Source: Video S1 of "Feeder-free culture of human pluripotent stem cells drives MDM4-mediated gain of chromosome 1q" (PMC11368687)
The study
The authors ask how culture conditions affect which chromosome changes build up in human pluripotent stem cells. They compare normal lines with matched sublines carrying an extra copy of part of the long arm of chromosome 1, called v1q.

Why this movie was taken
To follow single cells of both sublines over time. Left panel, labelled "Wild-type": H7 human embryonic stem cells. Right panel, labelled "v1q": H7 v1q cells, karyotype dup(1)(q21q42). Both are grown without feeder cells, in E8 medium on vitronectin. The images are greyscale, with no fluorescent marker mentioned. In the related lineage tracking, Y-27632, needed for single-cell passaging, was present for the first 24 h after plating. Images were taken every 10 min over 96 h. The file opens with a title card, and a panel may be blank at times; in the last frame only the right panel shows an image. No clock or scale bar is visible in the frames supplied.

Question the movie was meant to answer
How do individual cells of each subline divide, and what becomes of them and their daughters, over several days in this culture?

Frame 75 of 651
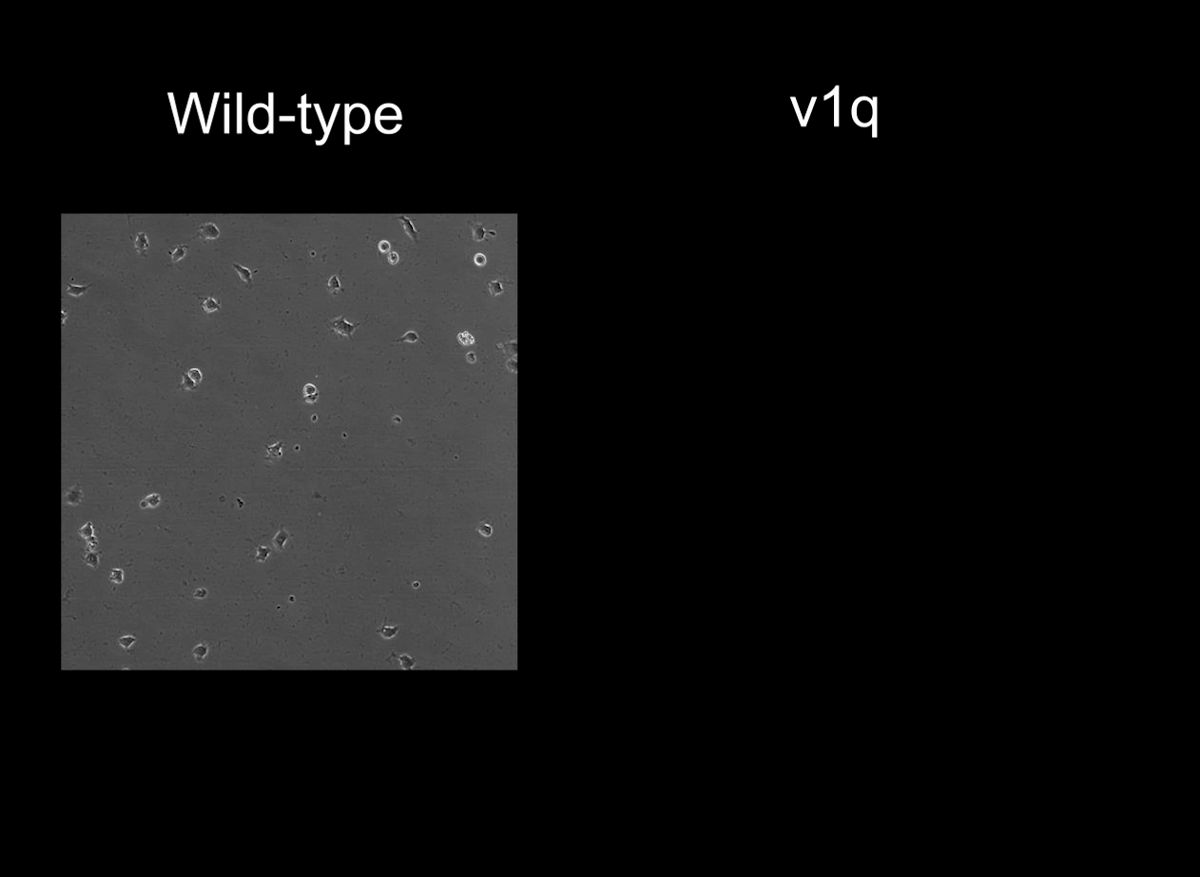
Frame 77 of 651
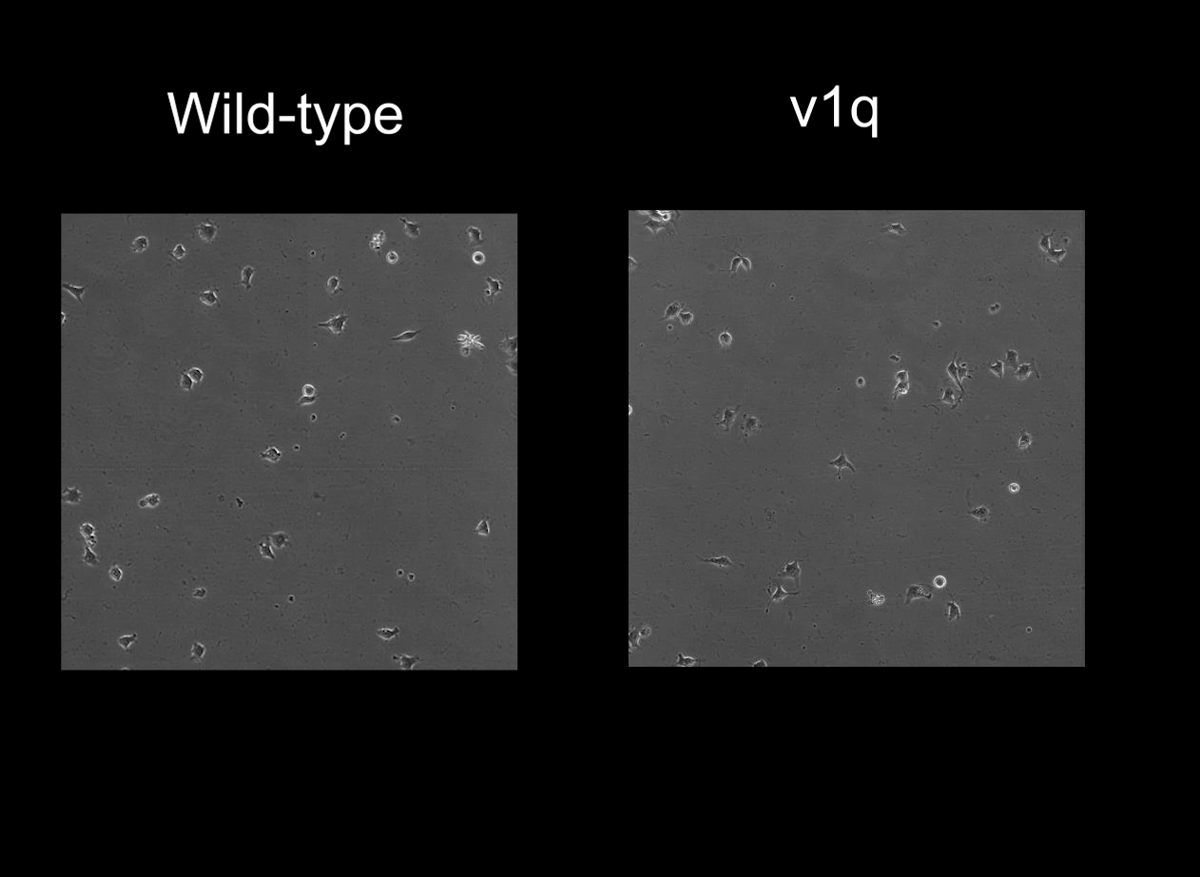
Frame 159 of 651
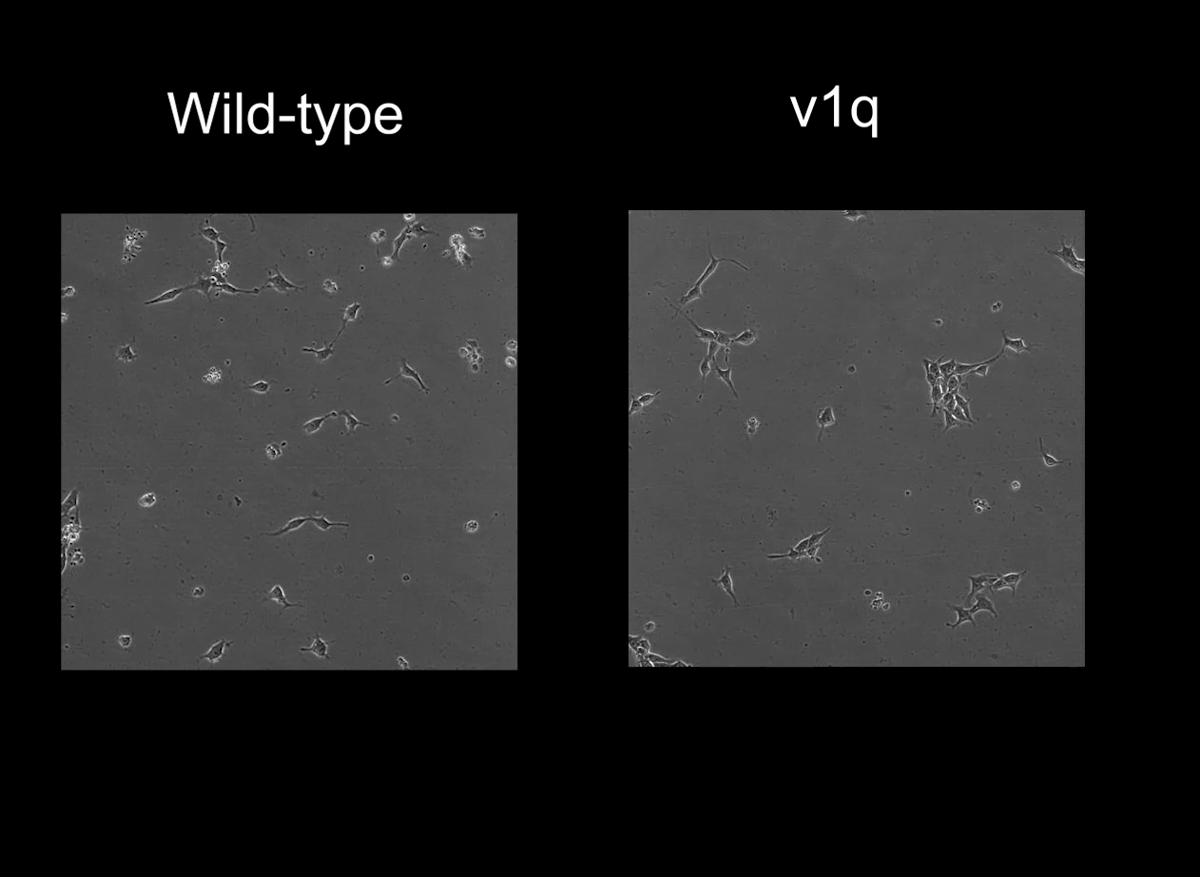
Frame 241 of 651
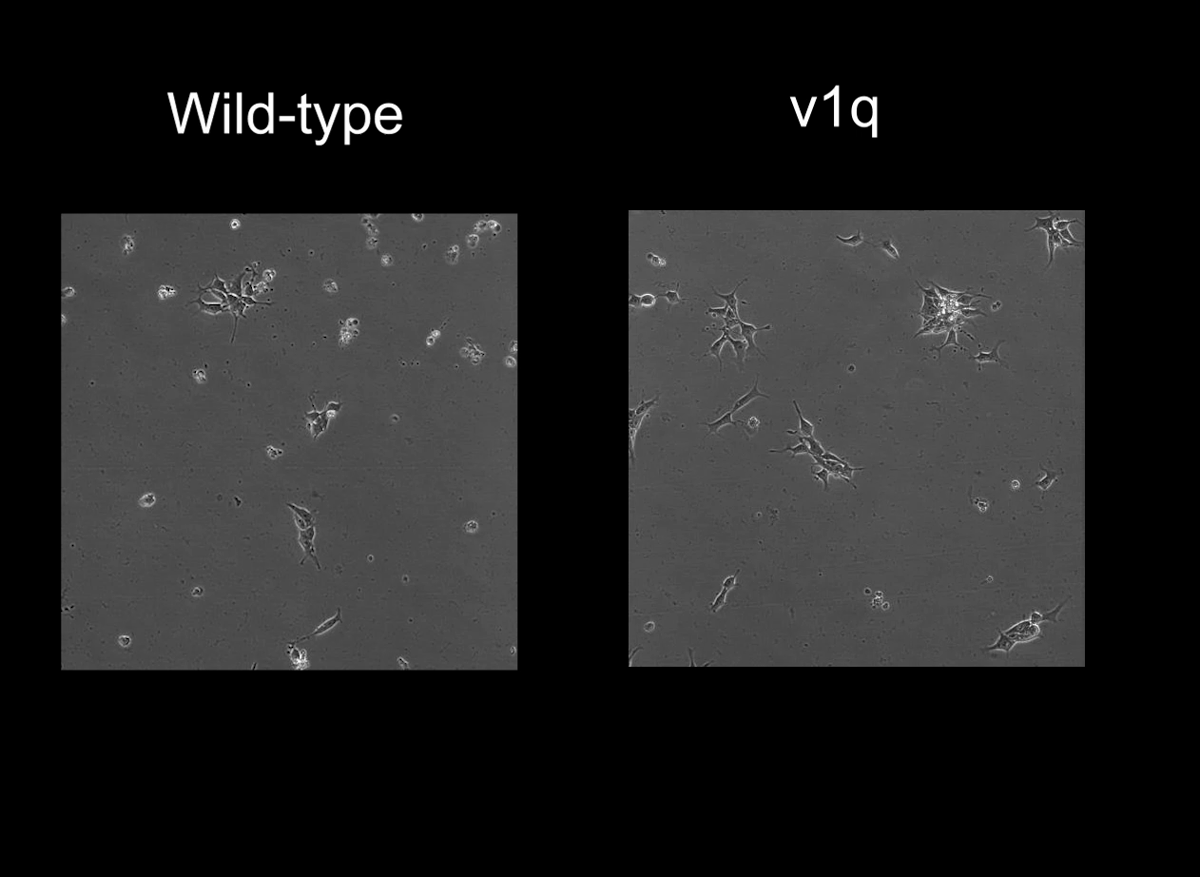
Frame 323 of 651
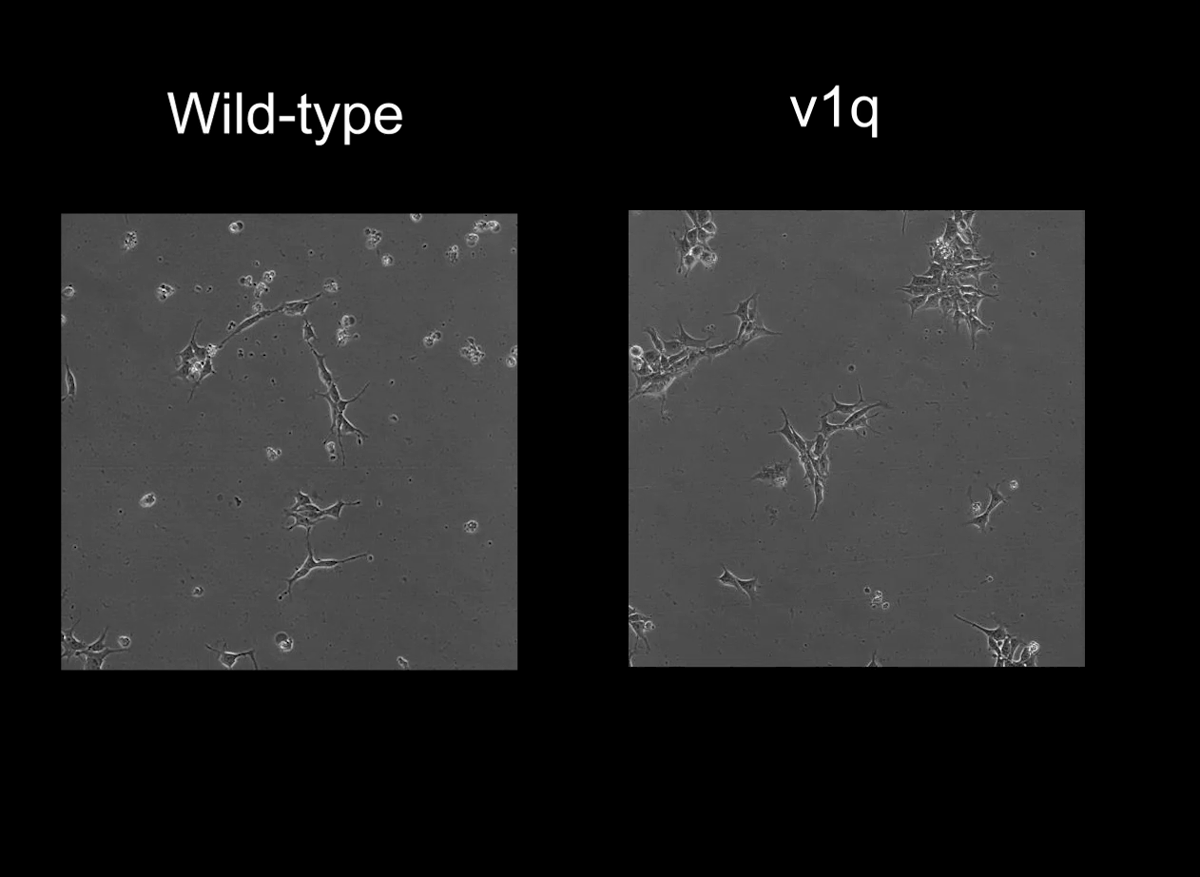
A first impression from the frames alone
Most of the v1q lead may be gained in the first 27 h, after which net growth looks more alike. Frames and notes: about 30 cells attach in each panel. By eye there are about 35 v1q against two dozen wild-type at 14 h, and about 50 against 20 at 27 h, a ratio near 2.5. At the end, moving-cell area is about 30% against 11%, a ratio near 2.7. Wild-type recovers from 4% to 11% over the last 65 h. Inference: the advantage may be front-loaded into the sparse phase, when Y-27632 was probably still present, and not build up steadily. That would point to survival or division soon after single-cell plating as the key selection step. Caveats: counts and area are different measures, dense v1q packing makes area underestimate late v1q numbers, and cells cross the field edges.

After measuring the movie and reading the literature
Extra-1q stem cells keep extending their early lead
In one filmed field, stem cells with extra chromosome 1q pull ahead of normal cells in about the first day, partly because some normal cells leave the picture, and over the remaining days they still grow faster overall, so the film does not show that the first day decides the outcome.

What cannot be settled comes first. The claim that v1q wins mainly in the first day needs growth at matched density, birth and death rates per cell, and replicate fields. None is possible with one film and one field per subline. Late v1q numbers cannot be counted either, because cells inside colonies are not resolved.

What is seen: both fields start with about 33 cells, and by 24 h I count about 20 wild-type and 47 v1q. Area without static corpses agrees: the ratio goes from about 1.0 at 16 h to 1.9 at 28 h, holds near 1.7 to 52 h, and ends at 2.55. The first reader's early jump and later plateau are in the pixels.

The conclusion drawn from them is not robust. The share of the final log lead present by 28 h is 0.80 for the whole field, but 0.65, 0.41, 0.44 and 0.69 when borders of 20 to 80 pixels are removed; by 24 h it is 0.11 to 0.56. One wild-type clump visibly slides out of the left edge at 14-16 h. After 30 h, v1q area still grows faster overall in five of five crops, 0.51-0.55 per day against 0.19-0.34. Packing should make area understate v1q, and my rough late estimates give a ratio near 6, but that is an inference.

Evidence against my reading: between 30 and 52 h wild-type grows faster than v1q in five of five crops, so the lead is built in episodes rather than steadily. Dark-spot counts, which I reject because they mark filopodia, would show little late change. In the source's Fig 7B the ratio scarcely moves from day 2 to day 3.

The source paper plots the time course. Fig 4D widens daily and is non-significant on day 1. In Fig 4G, 20 founders per subline, I read about 36 live cells each at 24 h, about five wild-type and three v1q deaths before 24 h, and most wild-type deaths later. Attachment at 2 h is similar, and v1q is about twofold to 2.6-fold ahead at 48 h. These argue against a decisive Y-27632 phase, though some use other lines and tree readings are from a low-resolution image. The nearest earlier paper, from 2014, already reported plating bottlenecks, continued death after division and relief by Y-27632.

Verdict: early gap confirmed in one field; front-loading and its link to Y-27632 not supported; a withdrawal-related step remains possible but untested.

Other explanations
1. True front-loading, with growth alike afterwards (about 15%). For: whole-field area ratio 1.0 at 16 h to 1.9 at 28 h, then flat to 52 h. Against: 30-95 h growth in 5 of 5 crops; share by 28 h only 0.41 and 0.44 in two crops; trees; Fig 4D widening daily.

2. WT loss around Y-27632 withdrawal adds a step at about 16-30 h (about 30%, compatible with the best reading). For: WT area falls 5.5% to 3.8% between 16 and 28 h; death seen at 26-28 h in one clump; several tree deaths at 25-30 h. Against: no medium change can be detected, the time from plating to frame 75 is unknown, and the whole-field WT decline at 4-24 h turns positive in 3 of 5 crops, those cut by 40 px or more.

3. Edge crossing and single-field sampling enlarge the early jump (about 65% as a contributor). For: checks. Against: only one exit was followed, v1q exits were not tallied, and the 80 px crop still gives 0.69 by 28 h.

4. Density-dependent WT recovery (about 20% as a contributor). For: WT faster at 30-52 h in 5 of 5 crops. Against: WT stalls at 52-74 h in 4 of 5. Untested at matched density.

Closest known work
PMC11368687 (source, opened): same cells; Figs 4D, 4G, 6F, 7B and S7B show growth and deaths by time. Left as new: only a one-field split of the lead by time, which is not robust.

PMC4110749 (Barbaric 2014, opened): normal v adapted H7 by time-lapse; 50% v 82% alive at 12 h, fewer normal cells re-enter the cycle, continued death after first and second divisions, relief by Y-27632. It already contains both the early-selection idea and its persistence. It differs in adapted lines and culture.

PMC11582570 (opened in passages): 1q gain, MDM4, reduced p53-mediated apoptosis, stronger competition at high density. No early-phase time-lapse in the passages read.

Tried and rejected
First texture segmentation lumped corpses with live cells and inflated WT. Automatic dark-spot counts marked filopodia and debris (111 spots for about 48 v1q cells at frame 241); taken at face value their ratio is 1.95 at 28 h and 2.15 at 95 h, which would favour the first reader, but the method failed on cells that can be seen. High-zoom hand counting of dense v1q colonies failed: cells not resolved, so late counts are demoted to estimates. Quadrants were too noisy. Checks for a medium change found none. Matched-density growth could not be run.

